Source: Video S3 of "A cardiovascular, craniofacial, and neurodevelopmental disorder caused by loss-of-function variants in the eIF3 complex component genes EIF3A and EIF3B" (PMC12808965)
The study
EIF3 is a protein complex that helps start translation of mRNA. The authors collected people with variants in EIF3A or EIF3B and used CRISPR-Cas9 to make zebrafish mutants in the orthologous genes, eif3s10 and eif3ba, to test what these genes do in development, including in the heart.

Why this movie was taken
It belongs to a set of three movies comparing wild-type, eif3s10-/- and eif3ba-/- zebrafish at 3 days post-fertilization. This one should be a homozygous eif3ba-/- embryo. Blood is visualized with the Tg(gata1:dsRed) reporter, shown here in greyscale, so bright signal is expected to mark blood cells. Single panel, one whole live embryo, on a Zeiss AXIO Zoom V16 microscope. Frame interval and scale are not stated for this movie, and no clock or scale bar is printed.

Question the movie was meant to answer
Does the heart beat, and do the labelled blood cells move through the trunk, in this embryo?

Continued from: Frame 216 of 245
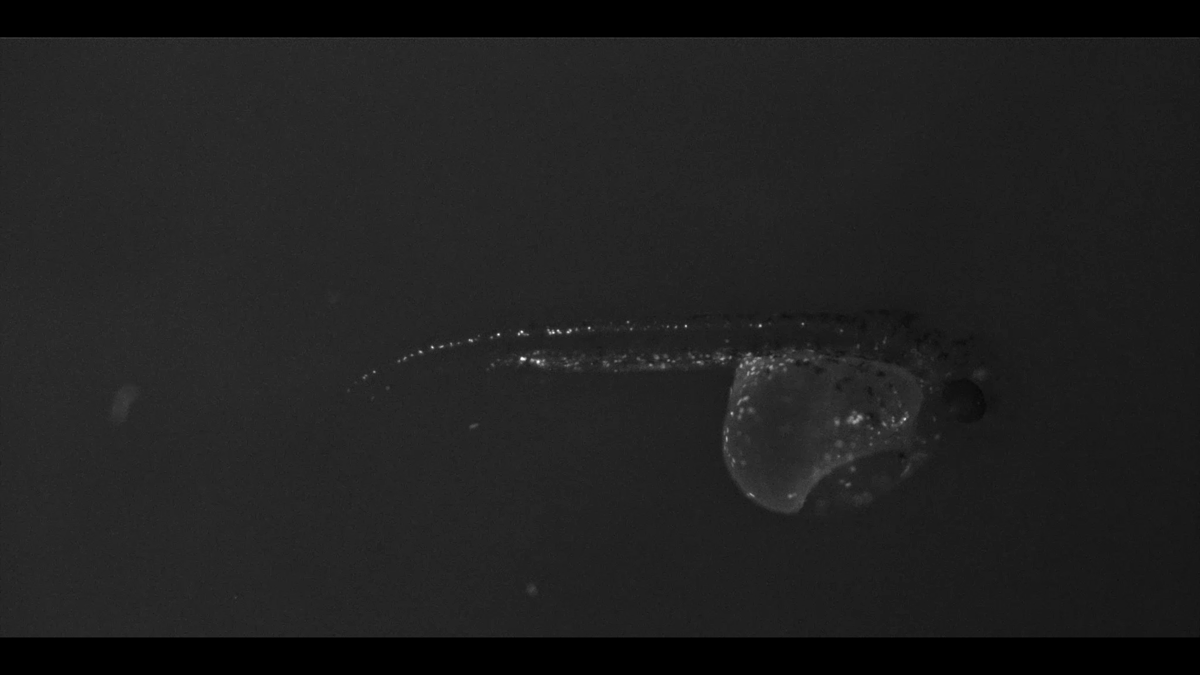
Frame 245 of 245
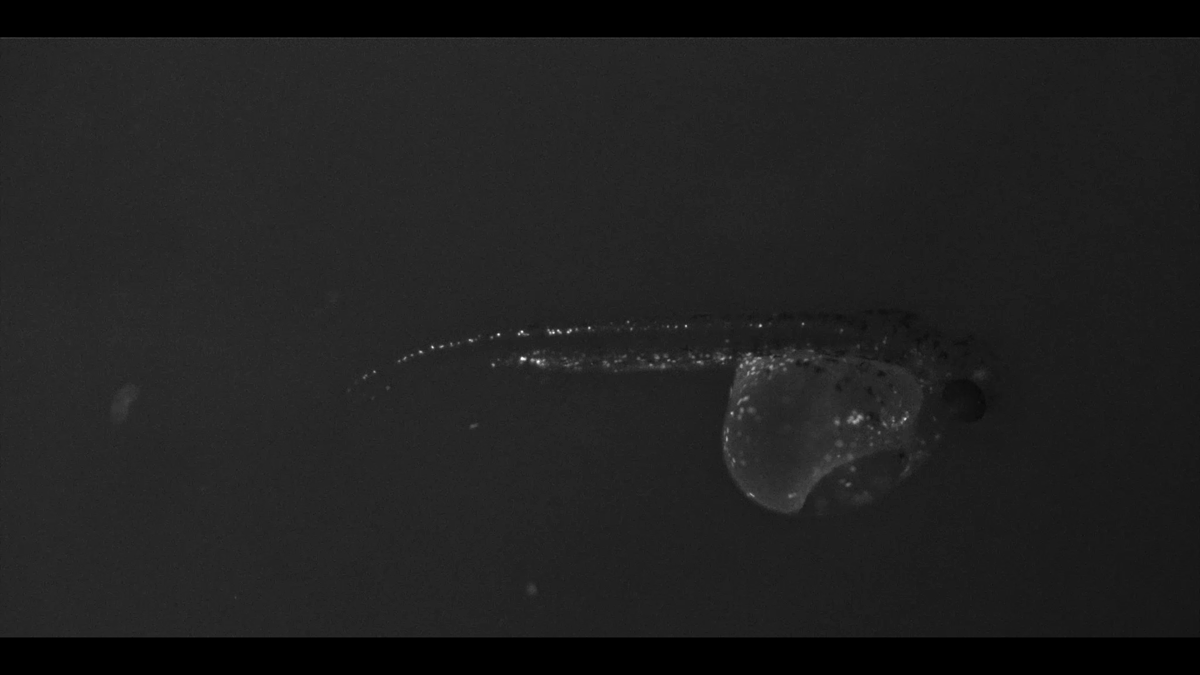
The embryo ends the recording with a heart that beats and trunk blood that does not flow. One more contraction begins at about frame 227, the twelfth in all, and the gata1:dsRed cells between the tailward cluster and the yolk still lie where they were at the start. The cluster, the yolk groups and the dorsal row are also in place.

Just tailward of the cluster, the remaining creeping cell reaches the stationary cell at about frames 236 to 240. It has covered about five cell widths over the movie, always toward the trunk. At frame 243 that spot suddenly becomes much brighter and stays so to the end. The faint arriving cell alone cannot supply that much signal, so another cell, a focus change or compression may contribute.

The movie therefore shows a regular but ineffective heartbeat, with almost no blood transport. Whether Eif3ba loss acts on heart muscle, on heart shape, on vessels, or through general developmental failure cannot be separated here.

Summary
Circulation at this age needs a pumping heart, open vessels and red cells free to travel. This embryo has made gata1:dsRed-labelled blood, but from frame 1 it also has a large yolk and a swollen space below the head, consistent with pericardial oedema. No beat falls within frames 1–9. From frame 12 the heart contracts twelve times, beginning at about frames 12, 31, 50, 69, 89, 109, 128, 149, 168, 187, 207 and 227. Each contraction pulls labelled spots at the front of the yolk toward the pericardial strand for four or five frames.

These beats do not move the trunk blood. Bright and faint cells between the tailward cluster and the yolk keep their positions from frame 1 to 245, as do the cluster, nearly all yolk cells and the dorsal row; the steady kymograph at the trunk–yolk junction agrees. The main exceptions are faint cells just tailward of the cluster, which creep toward the trunk, one by about five cell widths over the whole movie. Elapsed time is unknown.

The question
The heart beats. The movement is local, rhythmic (every 19 to 21 frames) and in the heart region, and the mutant companion movie pulses at a matching site. The contraction is small, and its chamber and rate per minute cannot be given without a frame interval. The study describes mutant heartbeats as slow, weak and irregular; in this short recording the rhythm is regular.

Labelled cells do not circulate through the trunk. In the wild-type companion movie, cells stream tailward in pulses along the aorta and trunkward in the vein, and the pattern changes within one or two frames. Here it does not change beyond noise in 245. The slow creep near the tail runs in the venous direction and could be residual flow, but migrating cells are not excluded. The likeliest reading is a pump too weak, misshapen or poorly connected to drive blood. Assignment to Eif3ba still depends on the inferred genotype and one embryo.

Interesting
The dorsal row of reporter-positive cells keeps its spacing throughout and reaches nearly to the tail tip. The wild-type movie has a similar row, which stays put while blood streams below it. These are probably spinal cord cells expressing the transgene, not blood (moderate to high confidence). Co-labelling with neuronal and vessel reporters would test this.

Red cells stay in the trunk, in the tailward cluster and on the yolk without visible loss, despite the beat. One cell where the trunk vessels cross the yolk changes slightly with each beat but stays in place, so some pulse probably reaches it. The cells could be stagnant, adherent or extravasated, and the cluster could be retained in caudal haematopoietic tissue. Imaging with kdrl:GFP and injecting a vascular dye would separate these.

The yolk is large and rounded, and its tubular extension under the trunk, which glows faintly in the wild-type movie, cannot be made out. Reduced translation might slow yolk use or body elongation, or the extension may be too dim (low to moderate confidence). Brightfield time courses, yolk-lipid staining and eif3ba mRNA rescue would test this.

